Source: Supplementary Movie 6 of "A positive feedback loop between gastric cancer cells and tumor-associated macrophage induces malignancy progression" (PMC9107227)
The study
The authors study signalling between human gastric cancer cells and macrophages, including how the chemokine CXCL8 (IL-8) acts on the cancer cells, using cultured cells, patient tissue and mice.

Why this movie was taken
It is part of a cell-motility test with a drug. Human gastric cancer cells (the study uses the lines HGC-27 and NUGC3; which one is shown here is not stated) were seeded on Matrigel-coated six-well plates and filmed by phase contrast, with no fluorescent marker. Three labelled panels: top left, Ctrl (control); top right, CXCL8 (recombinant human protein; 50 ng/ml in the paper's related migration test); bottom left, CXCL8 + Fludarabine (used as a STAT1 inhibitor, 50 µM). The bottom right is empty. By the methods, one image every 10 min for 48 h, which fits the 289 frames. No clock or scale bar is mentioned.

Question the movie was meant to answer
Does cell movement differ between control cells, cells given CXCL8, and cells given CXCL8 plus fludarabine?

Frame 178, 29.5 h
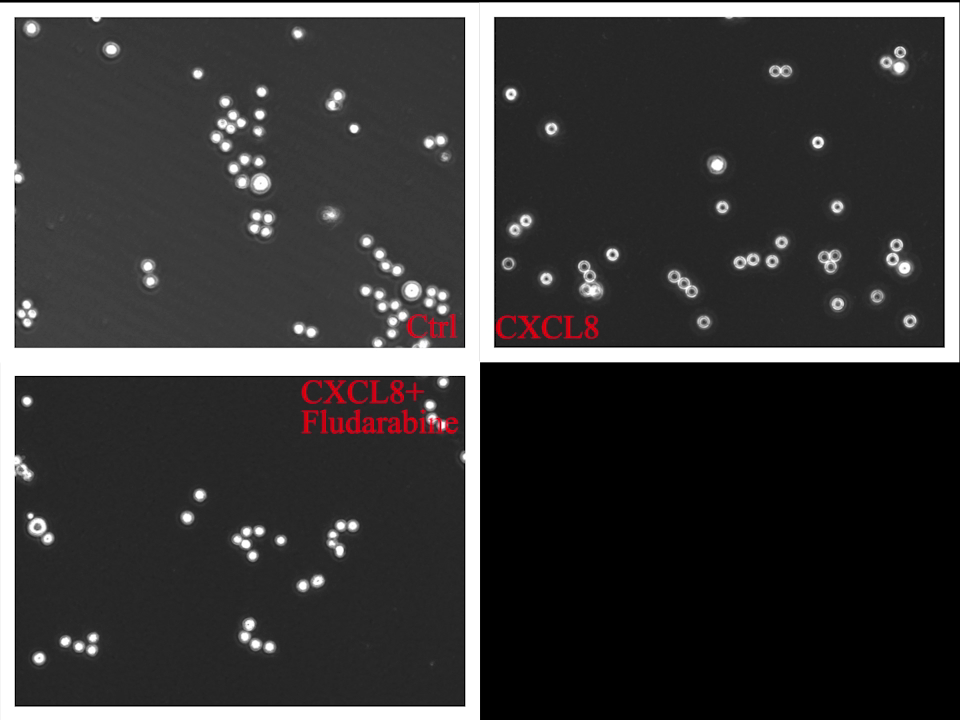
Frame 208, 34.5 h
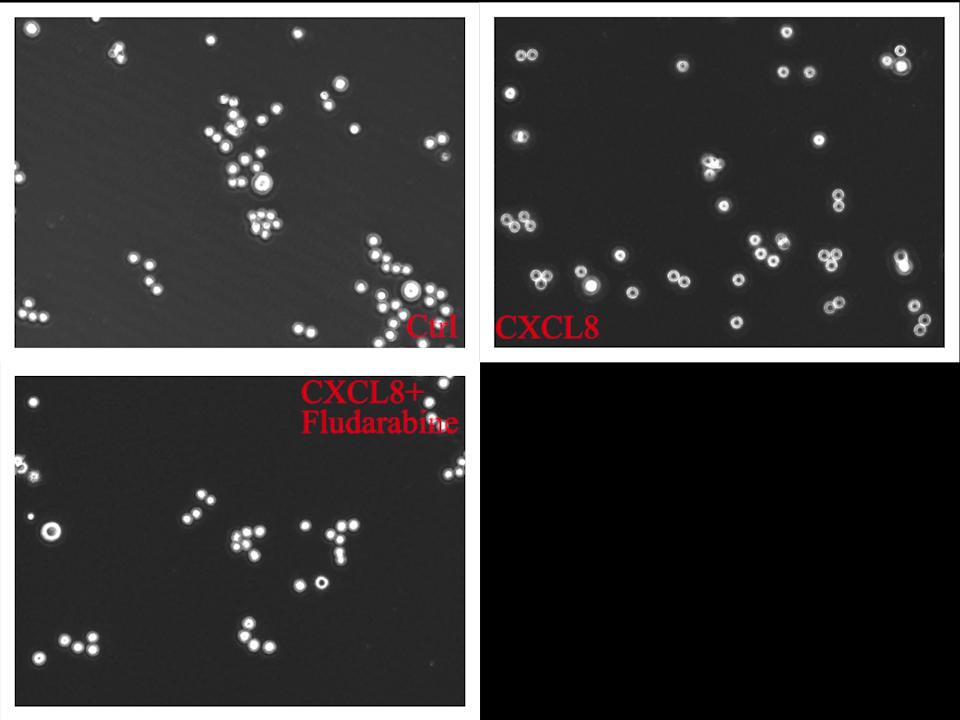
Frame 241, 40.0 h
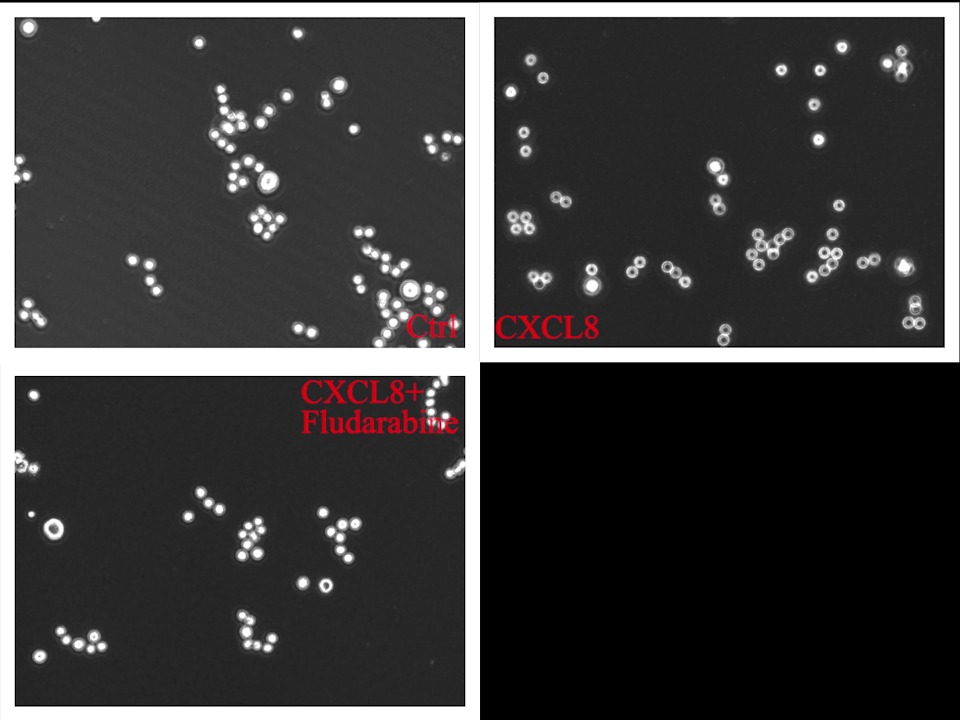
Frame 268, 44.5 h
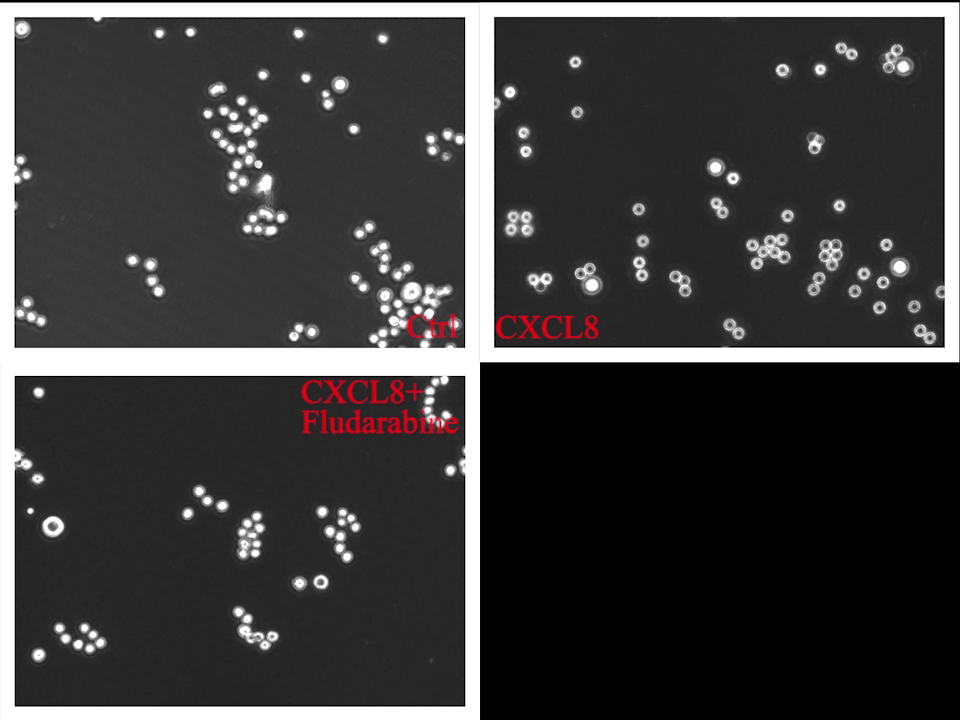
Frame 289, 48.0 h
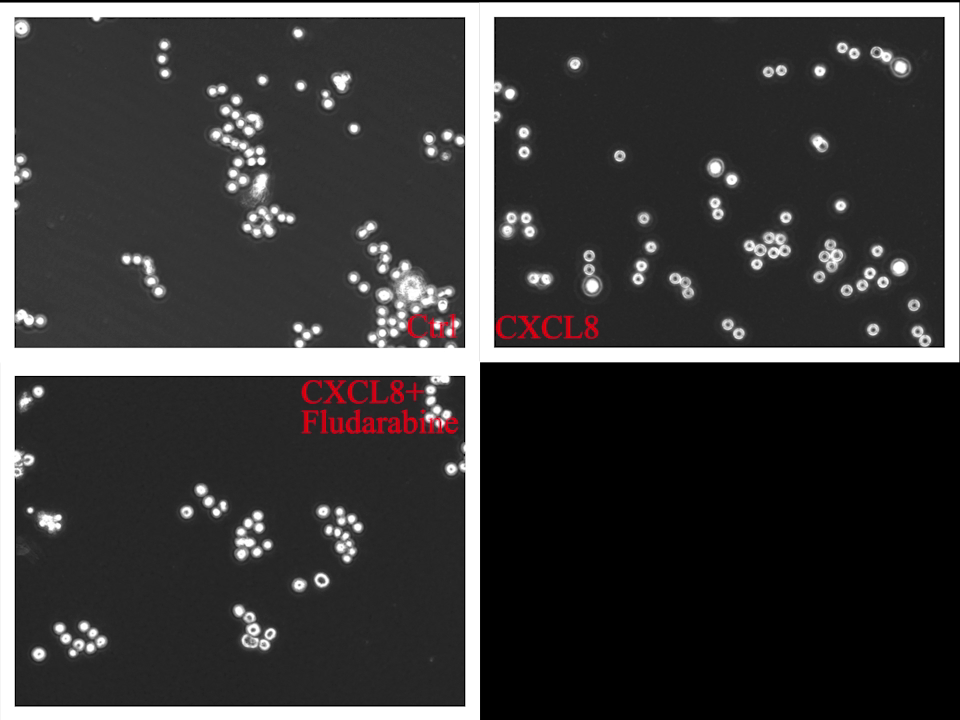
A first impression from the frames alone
Separate cells merge about 12 h after their division, too late for simple cytokinesis regression: possible cell-in-cell event or fusion. Seen: three distinct bodies persist until 31.5 h. By 32.8 h the large bright one has one close partner. At 34.2-34.5 h a dimmer body overlaps it, and by 35.5 h only one large bright cell is visible. Near 40-41 h this cell becomes lobed and then several bodies. Furrow regression normally occurs soon after mitosis, so a merger some 12 h later suggests another route. The fludarabine-treated giant similarly loses its smaller partner about 8 h after its split. Inference: entosis, where a round, poorly matrix-attached cell enters a neighbour, would explain late disappearance, polyploidy and possible later release. Fusion, stacking, or an aborted division at about 34 h also fit. An aborted division would itself be odd, because only about 6 h separates it from the next split. The notes do not describe this event.

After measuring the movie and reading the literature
Sister cells merge hours after splitting apart
After a many-way division, daughters of some oversized gastric cancer cells stay touching for hours (up to about 13 h) and then collapse into one larger cell within about 20 minutes; this was seen with and without CXCL8 or the drug, and most resembles a late failure of cell separation, although no marker was available to prove it.

The mechanism cannot be tested on this film: there is no bridge, membrane or DNA marker. What can be tested is whether bodies merge, and they do.

In the CXCL8 field at the right edge, a large cell splits several ways at 22.3 h. One partner stays against the brightest daughter until, between frames 207 and 209 (34.3-34.7 h), the two form a dumbbell and become one larger cell. No body leaves. The product stays round for over five hours and splits into about four at 40 h. One of the first reader's three bodies was a visitor that touched the family for about eight and a half hours and left unmerged.

The event repeats. Of 11 multipolar splits scored in selected large-cell lineages of two movies, 9 were followed by a clear merger, four of them at 8 h or later. One split was too crowded to score, and one showed no merger in its two hours of follow-up while the cell seemed to break up. The longest delay, 13.2 h, is in the si-CXCR1/2 movie's CXCL8 panel. One control and one fludarabine lineage are included, so CXCL8 is not required; rates by treatment were not measured. Of five bipolar divisions in the same strips, one re-merged after 3.2 h, and its product later divided three ways.

The best reading is late failure of cytokinesis. Merging bodies with a filmed origin are siblings in continuous contact, and the neck widens to one body in one or two frames. Two followed contacts between cells not from the same division did not merge. These are few, and one pair that merged had unknown kinship. Sizes rise on merging, but only one of five measured events falls inside the additive-volume range, four being within about one pixel of it; size does not separate fusion from engulfment. Entosis is disfavoured because no crescent or inner outline appears and the join is fast, though saturated interiors leave it open. Fusion of truly separated sisters also remains possible. An automatic census failed, missing the known event, and is not used.

The claim that twelve hours is too late for regression does not hold: chrysotile-treated cells regress 4-16 h into cytokinesis and their multipolar daughters often fuse back (PMC4891019). Weak adhesion, which stalls abscission in fibroblasts, may contribute but is untested here.

The source paper uses these films for tracks and distances. Fig. 4B identifies HGC-27; Figs 3 and 4, Supplementary Fig. 2 and the passages read do not mention mergers. This is a new case of a known process. What is left as new is the repeated split and re-merger, seen in two lineages.

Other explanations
True fusion of fully separated sisters, about 16%. For: same end picture; phase contrast cannot exclude brief separation. Against: continuous contact; two non-kin contacts without merger.
Entosis / cell-in-cell, about 5%. For: round cells; volume addition fits it too. Against: a widening neck completed in 10-20 min, no crescent host or vacuole seen. Interiors of the bright discs are saturated, so not formally excluded.
Stacking or focus, about 3% for the 34.5 h event. Real overlap shows two rings (frames 206, 224); the fludarabine dumbbell has a continuous outline and the index product stays larger for about 5 h. Possible for the dim pair at 169-171.
Aborted division at 34 h, about 1%: two bodies are followed from about 24 h.

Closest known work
Nearest: PMC4891019 (opened): chrysotile-treated RPE-1 and LC-HK2 cells; daughters fuse back after 4-16 h in cytokinesis, and multipolar divisions into 2-4 cells are often followed by fusion of daughters. Same event and time scale. Left as new here: no fibre needed, another cell line, and a repeated split and re-merger in one lineage (2 lineages).
PMC6721694 (opened): MGC-803 and MCF-7; cytokinesis failure and cell fusion feed multipolar division; spontaneous pair fusion 0.2-0.4%.
PMC5823655, PMC6702736, PMC3741384 (opened): detached fibroblasts halt abscission, keep a bridge into the next cycle and some become binucleate.
PMC11090133 (opened, few passages): late regression in hepatocyte organoids.

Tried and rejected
Automatic census of mergers in the CXCL8 panel failed: the tracker listed 103 candidate track ends, many of them focus jumps, gaps or divisions, and missed the known merger at 208. It gives no rate and is not evidence either way.
Partner left or divided elsewhere: rejected. A need for CXCL8: rejected by one Ctrl lineage; a change in rate is untested.
Volume: merged minus predicted range is -0.6 px or more (right 208, below), within (right 264), +1.9 px or more (left 195, inflated by a touching neighbour), +0.4 (fludarabine, above), -0.4 (Ctrl, below). So only 1 of 5 lies inside its range and 4 of 5 are within about 1 px of it; the test supports growth on merging but not a mechanism. Area segmentation of the cluster lumped touching cells and was not used.

